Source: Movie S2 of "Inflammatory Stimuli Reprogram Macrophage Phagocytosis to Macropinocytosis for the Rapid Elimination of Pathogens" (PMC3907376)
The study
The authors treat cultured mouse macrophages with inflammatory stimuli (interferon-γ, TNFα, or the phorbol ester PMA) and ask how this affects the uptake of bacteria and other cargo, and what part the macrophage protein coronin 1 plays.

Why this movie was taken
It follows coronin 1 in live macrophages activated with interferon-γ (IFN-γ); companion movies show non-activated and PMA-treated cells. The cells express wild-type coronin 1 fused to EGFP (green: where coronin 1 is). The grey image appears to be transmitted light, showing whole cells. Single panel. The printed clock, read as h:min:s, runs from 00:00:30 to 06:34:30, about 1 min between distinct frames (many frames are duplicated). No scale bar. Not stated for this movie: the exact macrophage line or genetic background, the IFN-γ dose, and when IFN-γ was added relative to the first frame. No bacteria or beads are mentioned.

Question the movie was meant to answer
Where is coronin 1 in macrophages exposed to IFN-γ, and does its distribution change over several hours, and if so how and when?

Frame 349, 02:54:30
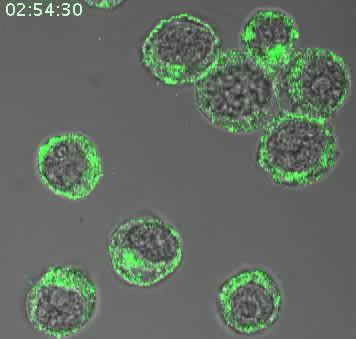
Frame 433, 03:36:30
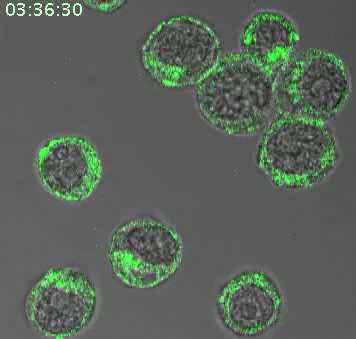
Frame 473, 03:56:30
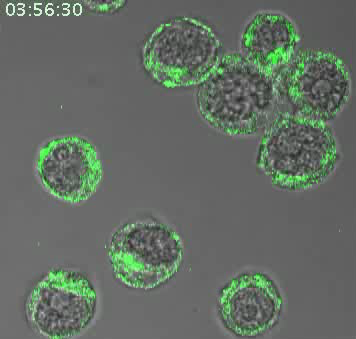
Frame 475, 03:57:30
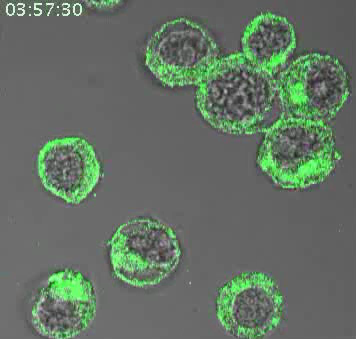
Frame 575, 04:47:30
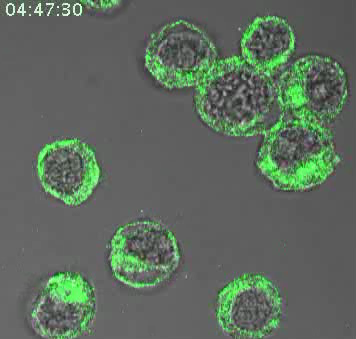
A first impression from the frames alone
Long-lived compact coronin 1 concentration at one juxtanuclear site. Seen: a broad perinuclear band condenses into a compact patch, loosens and re-forms between about 3:08 and 3:56. After 3:57 it stays dense against the same side of the nucleus for over 2.5 h, changing only in outline. Inference: a simply dissolved protein should not concentrate like this, so coronin 1 may gather around the centrosome, Golgi or recycling endosomes, or on perinuclear actin. The cortex-to-cytoplasm description does not predict a specific internal destination.

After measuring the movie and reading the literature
Coronin 1 patch beside one macrophage's nucleus
In one measured interferon-γ-treated macrophage, with look-alikes in one other cell of that movie and one PMA-treated cell, the protein coronin 1 forms a compact patch in the cell interior, which beside the first cell's nucleus stays for at least 2.6 hours; its sudden brightening is mostly refocusing, and what it sits on was not tested.

No compartment marker, z-stack or matching free-EGFP film exists for these cells, so what the patch sits on, and why it forms, is untested.

Resting macrophages carry coronin 1 at the cell edge; after activation it moves inwards. In the right-hand cell of the IFN-γ movie some of it forms a compact patch against one side of the nucleus, whose edge is visible in transmitted light. Over the last 2.6 h its centre moves less than 7 pixels. It is about two to three times brighter than the rest of the same cytoplasmic crescent, often as a horseshoe open towards the nucleus. Only 2 of 8 whole cells in this movie show such a patch, the second by eye and only clearly before a refocus.

Parts of the first reading fail. The strengthening at 3:57 is an imaging step that changes focus and brightens the whole field. The loosening and re-forming before it follows whole-field brightness (r = 0.87). The patch is visible at 373-413, before the large step, but weakly, and in some earlier and later windows it was not the brightest point of the crescent. Its steady late intensity is partly saturated, 8-12% of pixels, so constancy of amount is not shown. Two smaller imaging steps also fall in the late period.

In the PMA movie 1 of 3 cells examined closely has a clear interior patch to the end, though its position relative to the nucleus was not checked. None of 5 resting cells measured has interior signal, in one field.

Free EGFP in the paper itself forms a crescent, so thicker cytoplasm remains a serious rival; the dimmer cytoplasm just above the patch weakens it. I favour, at about even odds, membranes that normally cluster beside the nucleus: the paper reports puncta positive for filipin and FM4-64, and example infected cells in Fig 4A and 4C show coronin 1 clusters beside LAMP1. Fig 3A, by contrast, shows scattered puncta.

The source paper is therefore also the nearest known result. It scores only edge versus interior and draws scattered puncta. What remains new is small: one patch followed for hours in one uninfected cell. Searches found no report of such a site, but they reach only open titles and abstracts. Centrosomal actin is a possible but untested host.

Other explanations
(a) Thicker cytoplasm or a soluble pool, about 30%. For: free EGFP in Fig 3I itself forms a broad crescent, dark over the nucleus; phosphomimetic coronin 1 is reported as soluble; the bottom-left S2 cell's crescent looks filled. Against: in the right cell cytoplasm in the same columns above the patch is about half as bright; the free-EGFP example shows no such sub-patch, though it looks saturated. No z-stack; not excluded. 
(b) Actin around the centrosome, about 12%. For: single site, horseshoe; Arp2/3-dependent centrosomal actin in lymphocytes (PMC4802043). Against: no marker here; puncta are reported membrane-positive. 
(c) Focus, gain or saturation alone, about 5%. For: all brightness jumps coincide with steps; part of the patch is saturated. Against: patch visible at 373-413 before the big step, and persists across the small later steps. 
(d) Macropinosome or phagosome, about 3%. Against: no vacuole visible by eye at the site; lasts hours; no cargo mentioned.

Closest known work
Nearest: PMC3907376 (opened, the source): same protein, tag and stimuli; edge-to-puncta shift, and juxtanuclear clusters visible in Fig 4A/C infected cells. What is left: following one such patch in uninfected living cells for 2.6 h, in 1 measured cell. PMC4802043 (opened at passages): Arp2/3-driven actin at the lymphocyte centrosome; no coronin match. PMC5353622 (opened at passages): coronin 1A near the plasma membrane of osteoclast precursors, controls lysosome secretion; no juxtanuclear pool in passages read. PMC4390099 and PMC6049072 (opened by word search): no match for perinuclear or Golgi. PMC9274145 (not opened; abstract opening): coronin 1C confines actin on endosomes. PMC12307229 (not opened; abstract opening): central actin pool in migrating leukocytes.

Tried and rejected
Nuclear segmentation switched between thresholds (about 1300 versus 2000-2500 px), so nucleus-relative distance was not used. The peak finder followed the membrane shared with the lower cell before about frame 261 and the upper end of the crescent in several windows up to 361 and again at 441-461; those values are not patch values. Patch/cortex ratio dropped because the cortex signal varies strongly with focus. Onset timing and the 3:08-3:56 cycle rejected as confounded by focus. The upper small cell's bright spot is at a cell contact already at frame 1 and is not counted.

